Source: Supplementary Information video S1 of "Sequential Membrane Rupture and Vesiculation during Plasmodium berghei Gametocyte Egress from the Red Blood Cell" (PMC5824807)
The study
The authors use high-speed video, antibody labelling and electron microscopy to study how gametocytes of this rodent malaria parasite leave the red blood cell, a step that normally follows uptake of blood by a mosquito. The parasite lies inside two membranes: the parasitophorous vacuole membrane and the red blood cell membrane.

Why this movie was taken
It is one of four example recordings of female gametocytes (Female 1). Infected mouse blood was diluted 1:100 to activate gametocytes; the activation medium contains xanthurenic acid. Live cells were filmed by differential interference contrast with a 100x objective and a Phantom V7 high-speed camera. There is one grey-scale panel, with no fluorescent marker. The strain used for this recording is not stated. Observation began about 2 min after activation, but movie time does not equal time since activation. No clock, scale bar or label is visible in the supplied frames, and nothing marks which of the several cells is the gametocyte of interest.

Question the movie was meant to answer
What happens to the activated female gametocyte, its host cell and the surrounding membranes over time?

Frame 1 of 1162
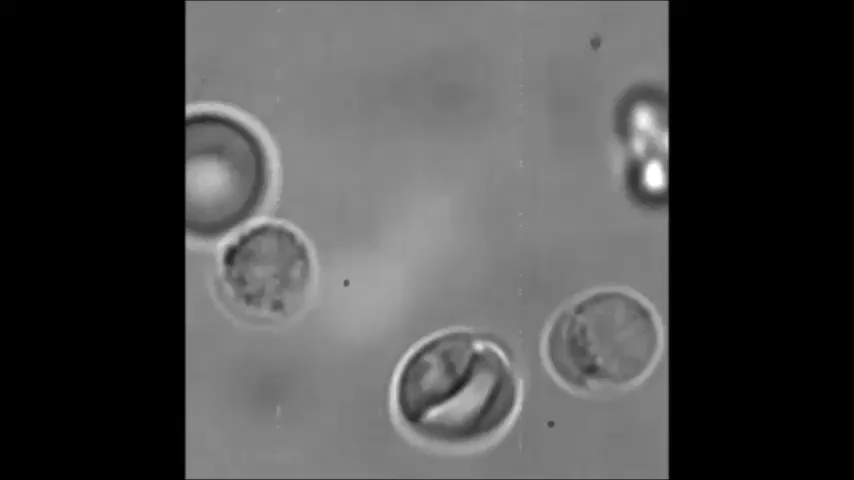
A female gametocyte is a fully grown sexual-stage parasite sealed inside a vacuole within a red blood cell, so two membranes separate it from the plasma. In a mosquito gut, a temperature drop and xanthurenic acid trigger cGMP and calcium signalling. Known from other work, the parasite then rounds up and discharges secretory vesicles (osmiophilic bodies in females); the vacuole membrane usually breaks first and the host membrane later, freeing a gamete that can be fertilised. This recording tests how that second barrier gives way and what becomes of it.

At this point, some minutes at most into activation, two cells look parasitised. In the right-hand cell, a large rounded body fills most of the host, leaving a crescent of red cell cytoplasm, with dark granules, probably haemozoin, along their boundary; the host outline still looks closed. The granular cell on the left has a faint outer rim standing off its body on one side, which could be host membrane around a rounded parasite. The central cell holds a pale elongated band and a bright arc at its edge, so it may be a deformed red cell or another infected one. No cell has visibly released a parasite, and DIC cannot show whether any vacuole membrane is still intact.

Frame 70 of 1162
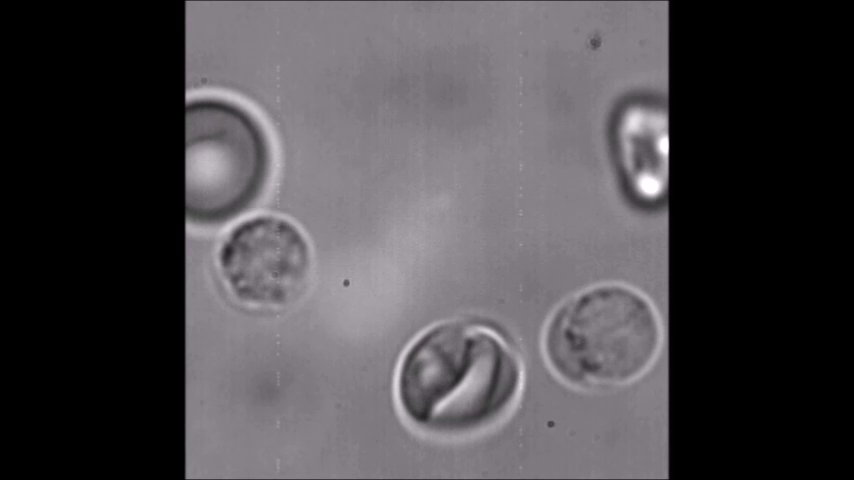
No host membrane has visibly opened over this stretch, so both candidate gametocytes are still held in at least one barrier. In the left granular cell, the gap between the faint outer rim and the rounded body keeps about the same width, while the rim itself becomes fainter. The host envelope is therefore not settling onto the parasite; a small focus change or a slight turn would be enough to weaken the rim.

In the right-hand cell, the rounded parasite still leaves a crescent of host cytoplasm, and its boundary granules now look more clumped. If they are haemozoin, they may be shifting as the parasite cytoplasm moves, though heavy compression of the first frame exaggerates the difference. Both cells have much weaker edges than the smooth, apparently uninfected red cell on the left. That suggests their hosts contain less haemoglobin, through parasite digestion or leakage, and does not prove rupture. The central cell tilts slightly and stays closed.

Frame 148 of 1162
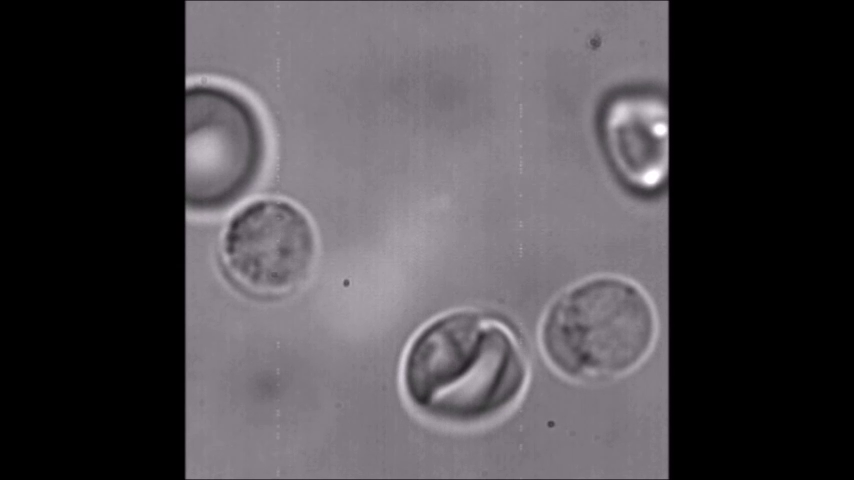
Both candidate gametocytes remain enclosed, so activation has not yet produced a visible opening in either host membrane. In the right-hand cell, the granules between parasite and host crescent loosen from a compact clump into a scattered band, and the parasite's edge there becomes less distinct. If these are haemozoin crystals, which lie inside the parasite, its cytoplasm may be stirring or its surface reshaping. A slow roll or small focus change would look similar, and neither reading shows that the vacuole membrane has broken. The host outline stays continuous and about the same size, giving no sign of swelling or collapse.

In the left granular cell, the outer rim becomes distinct again at nearly the same distance from the body. Its earlier fading was therefore a change in visibility, from focus or a slight turn, and the envelope has kept its position around the parasite. The central cell tilts further while keeping its internal folds and band, consistent with passive movement in the medium rather than egress.

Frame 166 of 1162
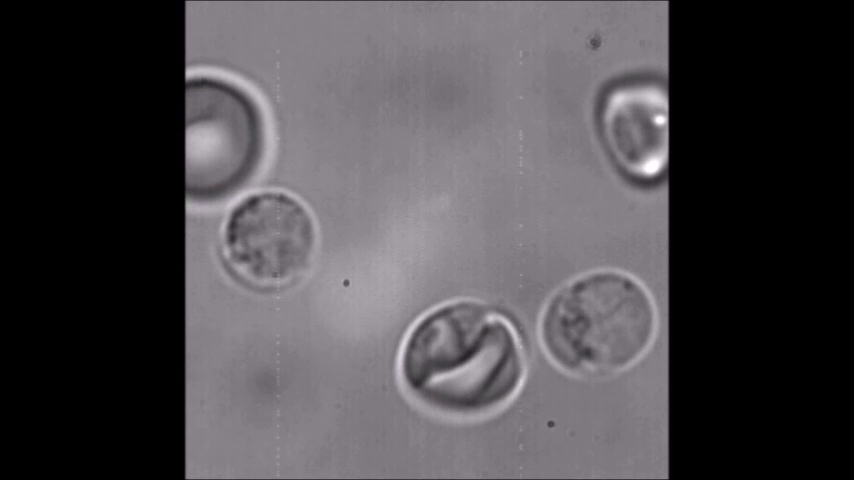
Neither candidate gametocyte has opened its host cell over this short interval, so the final barrier to release still appears to hold. All the cells, including the smooth, apparently uninfected red cell, drift gradually the same way, which points to flow or stage movement rather than force from a parasite. The right-hand host keeps its size and closed outline. Its granules still sit along the border between parasite and crescent but form a slightly darker, more continuous band.

A faint oblique line also becomes clearer within that parasite's otherwise pale body. It could be a surface fold or an internal boundary, but a small roll or focus change is as likely, so it is not evidence of vacuole rupture. In the left granular cell, granules rearrange slightly near the side with the outer rim while that rim persists, again fitting slow turning. If the parasites are discharging egress vesicles, the process is not resolved here by DIC.

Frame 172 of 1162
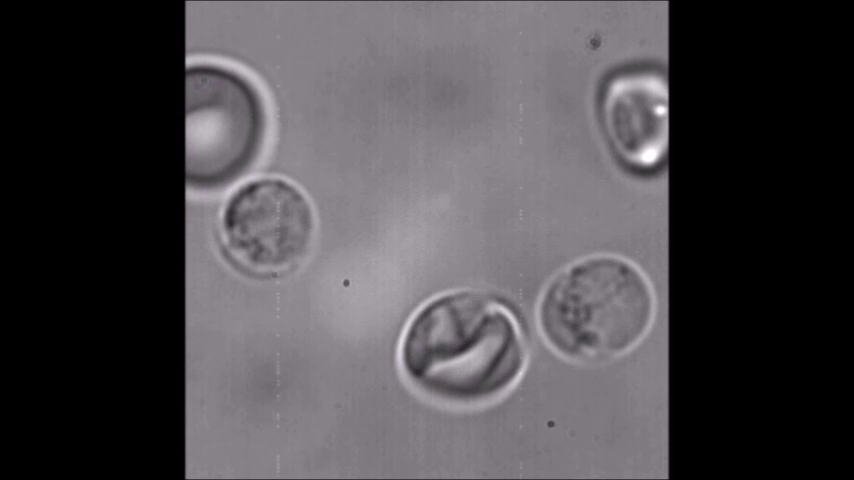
Both candidate gametocytes are still enclosed, and neither host cell has swollen, shrunk or opened. In the right-hand cell, the dark band between parasite and host crescent breaks up into separate granules, with one clump left at its lower end. Haemozoin crystals jostling in fluid parasite cytoplasm could do this, but so could a slight change in focus or roll. The oblique line inside this parasite persists, so it is probably a real fold or boundary, though its identity is still unknown.

The left granular cell keeps its outer rim and its granules along one edge, so its envelope still stands off the parasite on that side.

All the cells move the same way faster than before, by about a tenth of a gametocyte's diameter, and the small differences between them are no larger than their usual independent jostling. This fits movement of the stage or of the whole fluid layer, and none of it requires force from a parasite.

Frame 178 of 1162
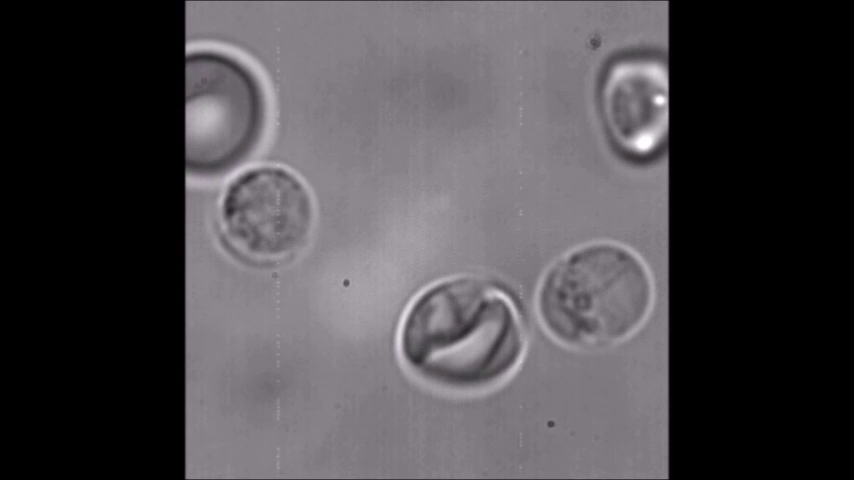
Neither candidate gametocyte has made visible progress toward release: both host outlines stay closed and unchanged in size. In the right-hand cell, the granules along the crescent keep their overall arrangement, but a few shift slightly and one takes on a ring-like look, while the lower clump stays in place. Small jostling of haemozoin in the parasite's cytoplasm would fit, as would a slight focus change, so this is not a sign that vesicles have been discharged or that the vacuole membrane has opened. The oblique line in the pale body persists across the cell's drift, which supports a real fold or boundary within or on the parasite.

The left granular cell also keeps its offset outer rim. All the cells now travel together, about a fifth of a gametocyte's diameter and by nearly equal amounts. That uniformity points to movement of the stage or of the whole fluid layer, and the parasites are being carried passively.

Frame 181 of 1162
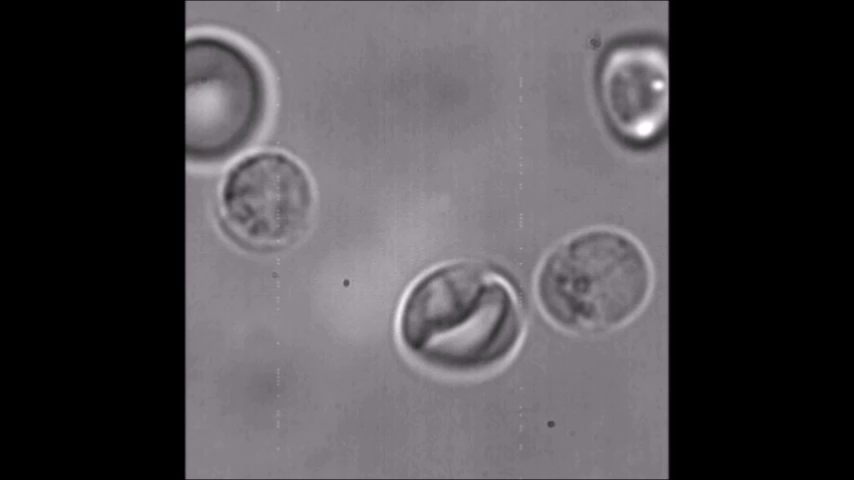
Both candidate gametocytes remain inside closed hosts of unchanged size, so this short interval shows no rupture or release. In the left granular cell, the granules nearest the offset outer rim resolve into coarser, darker clumps while the rim itself stays in place. If they are haemozoin, crystals moving within the parasite's cytoplasm could contribute, but the envelope around them has not changed.

In the right-hand cell, the ring-like granule and lower clump persist, and the oblique line across the parasite can still be followed, only slightly weaker than before. Its persistence still favours a real fold or boundary in or on the parasite. Both parasites change in texture at about the same moment, which favours a slight focus shift or image compression over two coincident cellular events. The central cell keeps its folds, and all the cells are carried together by nearly equal distances, again as passive drift.

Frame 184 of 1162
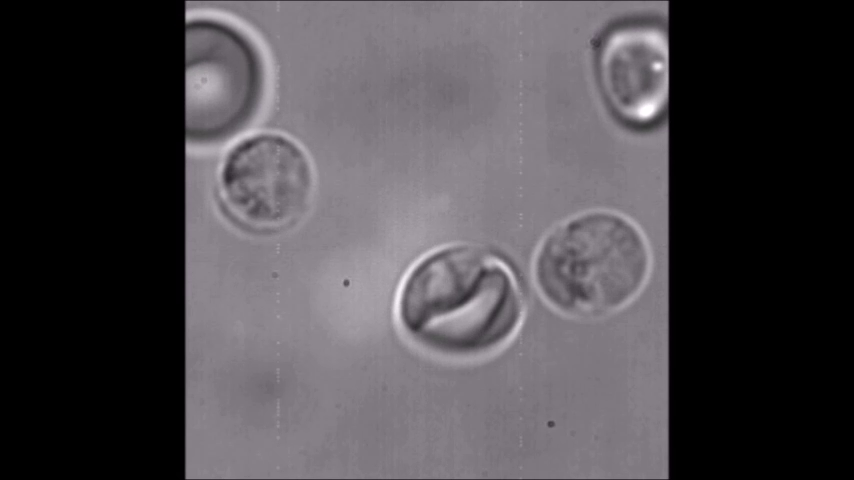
Both candidate gametocytes are still sealed in their host cells, with no rupture, swelling or shrinkage in this brief interval. In the right-hand cell, the parasite keeps its position against the host crescent. Its ring-like granule blends with its neighbours into a looser, branching cluster while the lower clump stays put, so any haemozoin movement is local and probably just jostling within the cytoplasm.

In the left granular cell, the coarse clumps noted last time soften again while the offset rim stays where it was. That quick reversal, alongside a similar texture change in the right-hand parasite, strengthens the case for focus or compression effects over vesicle discharge or a vacuole membrane opening.

The central cell keeps its folds, and all the cells, including the apparently uninfected one, shift together by nearly the same distance. The parasites are therefore being carried passively, with no sign yet of force directed against their hosts.

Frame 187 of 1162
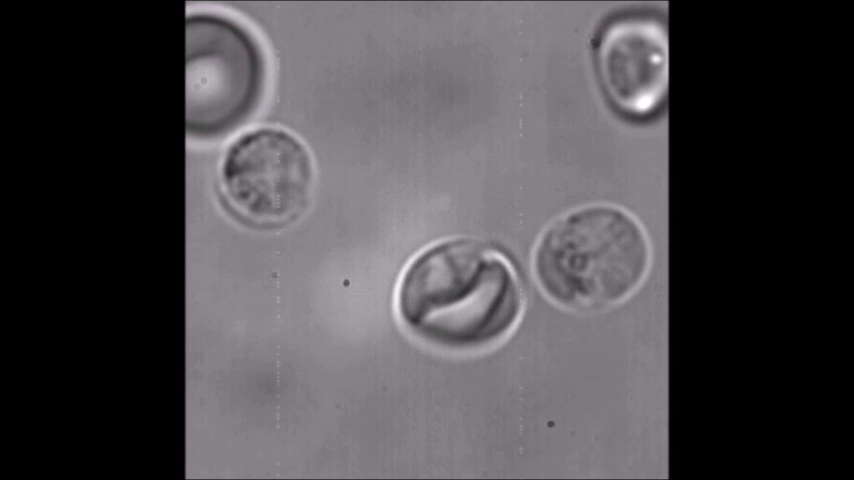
Both candidate gametocytes remain enclosed, and neither host has swollen, collapsed or opened, so any egress signalling under way has still not visibly breached the outer barrier. In the right-hand cell, the ring-like granule stands out again at the same place beside the host crescent, with the lower clump still below it, and the faint oblique line can again be traced across the parasite. The looser, branching cluster I described last time was therefore probably not a real rearrangement of haemozoin. The granules seem to hold a stable layout within the parasite, with their visibility varying with focus or compression.

The left granular cell keeps its dark granules along the same edge and its offset rim, so the space between envelope and parasite has not measurably changed. The central cell keeps its folds, and all the cells, including the apparently uninfected one, move together by nearly equal distances, which is again passive transport. DIC still cannot tell whether either vacuole membrane is intact.

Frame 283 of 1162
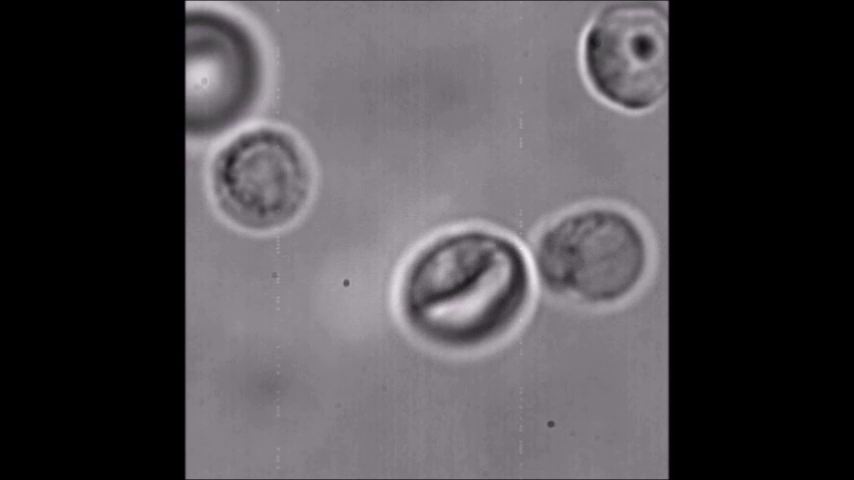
Both candidate gametocytes still appear enclosed, but the right-hand parasite's interior is less static than I said last time. Before focus changes, its ring-like granule loses definition, the lower clump tightens beside the host crescent, and a dark granule appears on the parasite's far side. If these are haemozoin crystals, they are probably being jostled or carried in fluid cytoplasm, although a slow roll could bring the same granules into view. The line across the parasite bends and then straightens, which would also fit turning.

The latest, abrupt change is optical: every cell's halo broadens together, and the cell at the upper right edge inverts its contrast. In the left cell the rim thickens with the same refocus but still forms a closed ring around an off-centre body, so its envelope is intact. The right-hand parasite now stands out as a rounder body, with a notch where it meets the crescent. This may be the parasite bulging against its host, but it appears only with the refocus, so rounding up or rupture cannot be inferred.

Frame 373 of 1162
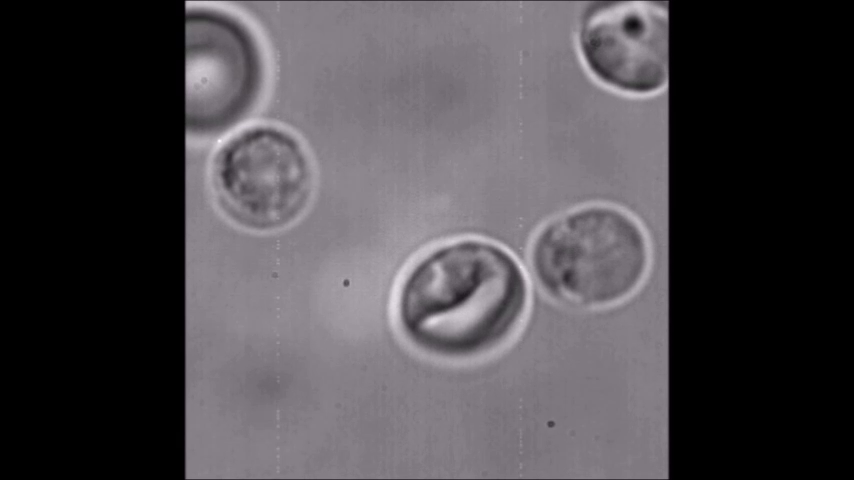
Both candidate gametocytes are still enclosed, and the right-hand host membrane that seemed indented last time proves intact as focus recovers. After blurring briefly further, the right-hand host regains a smooth, closed outline around parasite and crescent. The notch and apparent bulge therefore came from defocus, not from the parasite pressing outward. Its slightly larger outline accompanies the same refocus, so it is not evidence of host swelling. The left host's offset rim sharpens again too, confirming that its envelope had not collapsed.

In the right-hand cell, the granules again form a band beside the crescent, with a dark lower clump and short pale clefts at the band's ends. The clefts could be vacuole space between parasite and host or simply edge contrast, so they do not show vacuole rupture.

The central cell and the one at the upper right edge drift in opposite directions, favouring independent passive movement over stage motion. The central cell's folds shift slightly while it stays closed.

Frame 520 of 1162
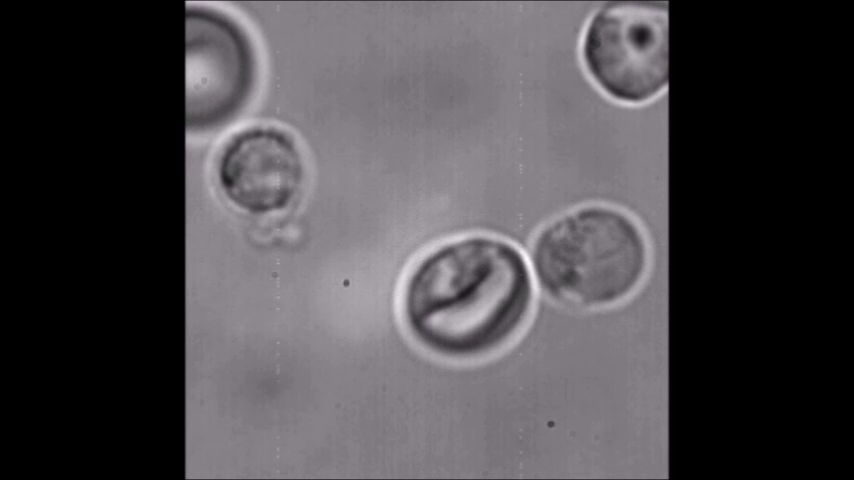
The left granular cell is a parasite that now breaks out of its host envelope, and the host membrane gives way at one site. The rim is closed until about frame 445. By frame 447 a gap has formed in it, on the side standing off the parasite and away from the neighbouring uninfected red cell, and it widens while the rest of the rim is unchanged. Within about twenty frames that remaining rim fades and draws in around the parasite, and a pale, rounded lobe emerges at the gap and stays tethered. It gains neighbours and becomes a small cluster of vesicle-like lobes. Focus shifts only after the gap has formed, so the opening is real. The host outline had not enlarged beforehand.

A local pore followed by recoil of the envelope fits a membrane under tension, whose loosened spectrin-actin skeleton probably lets it vesiculate. The extruded lobe could instead be vacuole membrane pushed out through the pore. In P. falciparum, gametocytes lacking the perforin-like protein PPLP2 fail to permeabilise the host membrane after the vacuole membrane has lysed (PMC5104695); nothing here reports which molecule acts.

This confirms the rim was host envelope, so the earlier stillness was not failed activation. The right-hand parasite remains enclosed; its changing granules follow focus.

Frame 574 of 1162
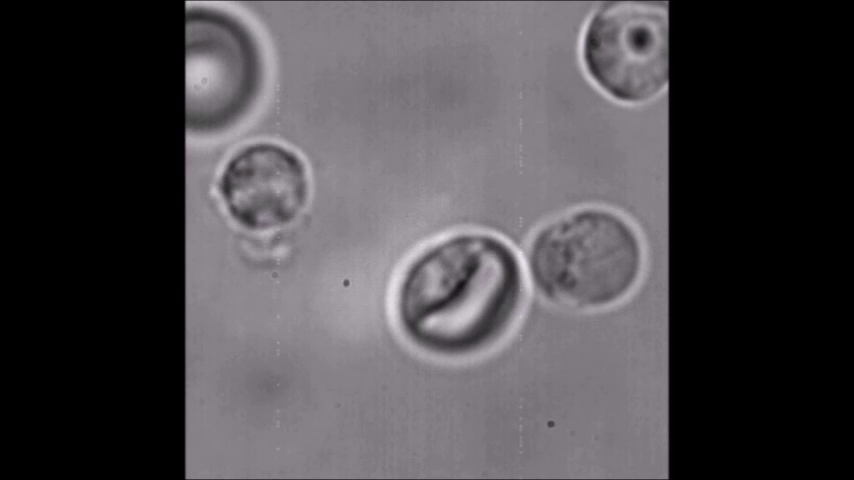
The released parasite on the left is still tethered to remnants of its former envelope. The pale lobes first gather around a short bright stalk, then spread into a looped cluster. Late in the interval the parasite shifts away from the neighbouring uninfected red cell, and the cluster travels with it. This shared movement suggests attachment, probably where the opened host membrane, perhaps with vacuole membrane, still adheres to the parasite surface. The changing lobes could be membrane folding and vesiculating further, or simply flexible remnants turning with the parasite.

The parasite stays compact and round, so its own plasma membrane and cortical skeleton appear to have survived egress. A small pointed bump appears on another side, coinciding with sharper focus. It may be a second envelope remnant, not necessarily a new protrusion. The shift is probably passive, since a female gamete has no flagellum and the neighbouring red cell also moves slightly.

The right-hand parasite remains enclosed; its granules blur and sharpen again with focus, with no sign of rupture.

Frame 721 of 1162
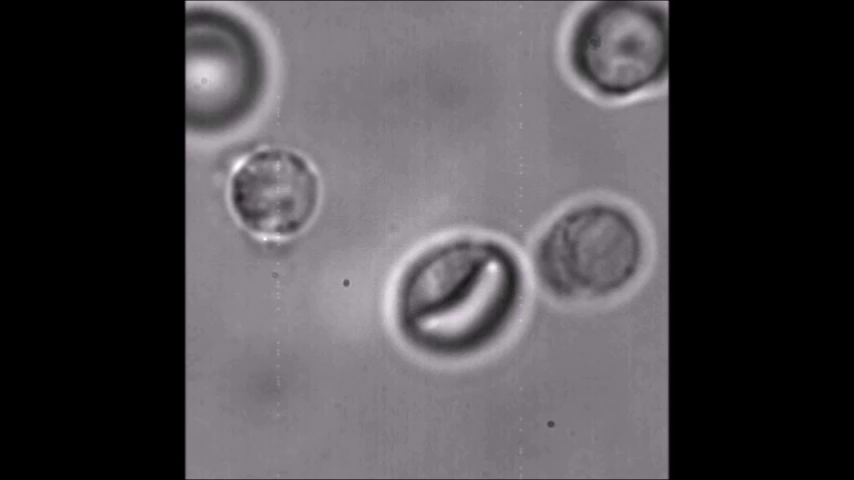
The released parasite still carries its envelope remnants, which now lie much closer to its surface. The looped cluster first condenses into a single bright mass, but focus softens at the same time, so that step may be optical. Once focus recovers, the mass shortens gradually from a stalk with a pale skirt to a thin bright plate against the parasite. The opened host membrane, perhaps with vacuole membrane, may be curling and collapsing onto its attachment site; a slow roll carrying it beneath or above the parasite would look similar. Nothing is seen drifting away, so detachment is not shown.

Small bright patches now also mark the parasite's opposite side, making several adhering fragments more likely than one tether. The body stays round and about the same size, consistent with an intact gamete surface membrane.

The right-hand parasite remains enclosed. Its border with the host crescent becomes smoother as halos broaden across the cells, so this probably reflects focus rather than vacuole rupture.

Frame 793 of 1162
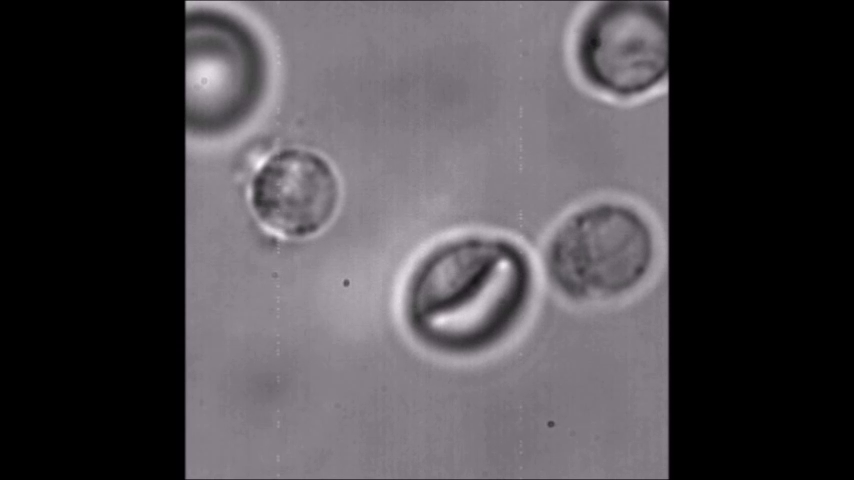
The released gamete keeps at least two separate envelope remnants, and they now behave differently. The original one, left where the envelope opened, stays as a bright plate pressed against the surface away from the neighbouring uninfected red cell. A second patch, on the side facing that cell and roughly a third of the way round the gamete, first lies flat and then stands out as a tuft with faint lobes. As it does so, the parasite moves away from that red cell faster than before and turns slightly, and both remnants turn with it. The opened host membrane, perhaps with vacuole membrane, is therefore probably anchored at several points, with a flexible flap that flow could draw out or a roll could bring into profile. The parasite's pale interior patches also rearrange, which fits turning.

The gamete stays round, with no sign of lysis. It moves further than the other cells, but passive drift of a free cell would explain this.

The right-hand parasite remains enclosed. Its granules look more distinct beside the crescent, as they have with earlier focus changes, and its host outline is closed.

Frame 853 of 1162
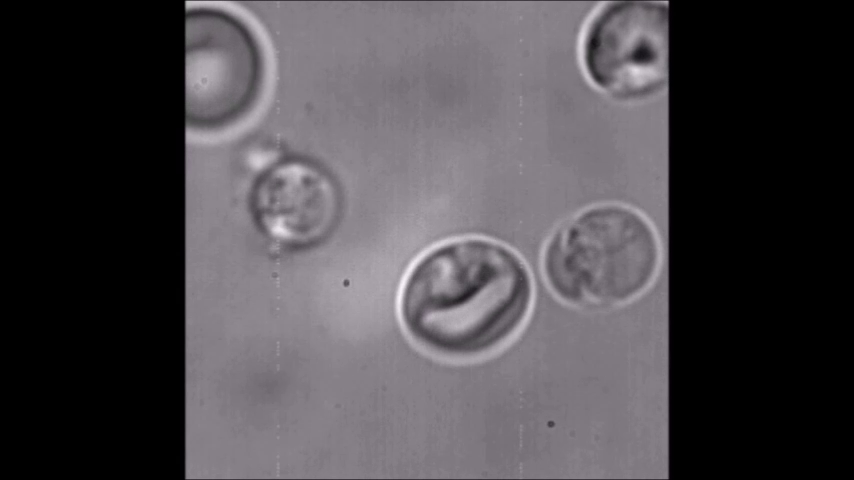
The released gamete stays round and still carries its opened envelope, so what follows egress here is slow drift with membrane remnants attached. It moves gradually further from the neighbouring uninfected red cell, and the bright tuft stays anchored on the side facing that cell. The original remnant persists separately on the lower side as a flat plate with a small dark fragment beside it. Different pieces of host membrane, perhaps with vacuole membrane, therefore seem to have taken different forms, one a projecting flap and the other pressed onto the surface. The plate now seems to overlie the body, but only after an abrupt refocus that alters every cell, so it has not necessarily moved.

The right-hand parasite remains enclosed. Before that refocus, its border granules gradually outline a small oval beside the host crescent while the central cell's contrast holds steady. That weakens my earlier claim that its granules simply follow focus; haemozoin jostling or a slow roll is likely. Refocusing then restores pale clefts at both ends of the crescent, where I described them before. They are probably real gaps or folds between parasite and host, but do not show vacuole rupture.

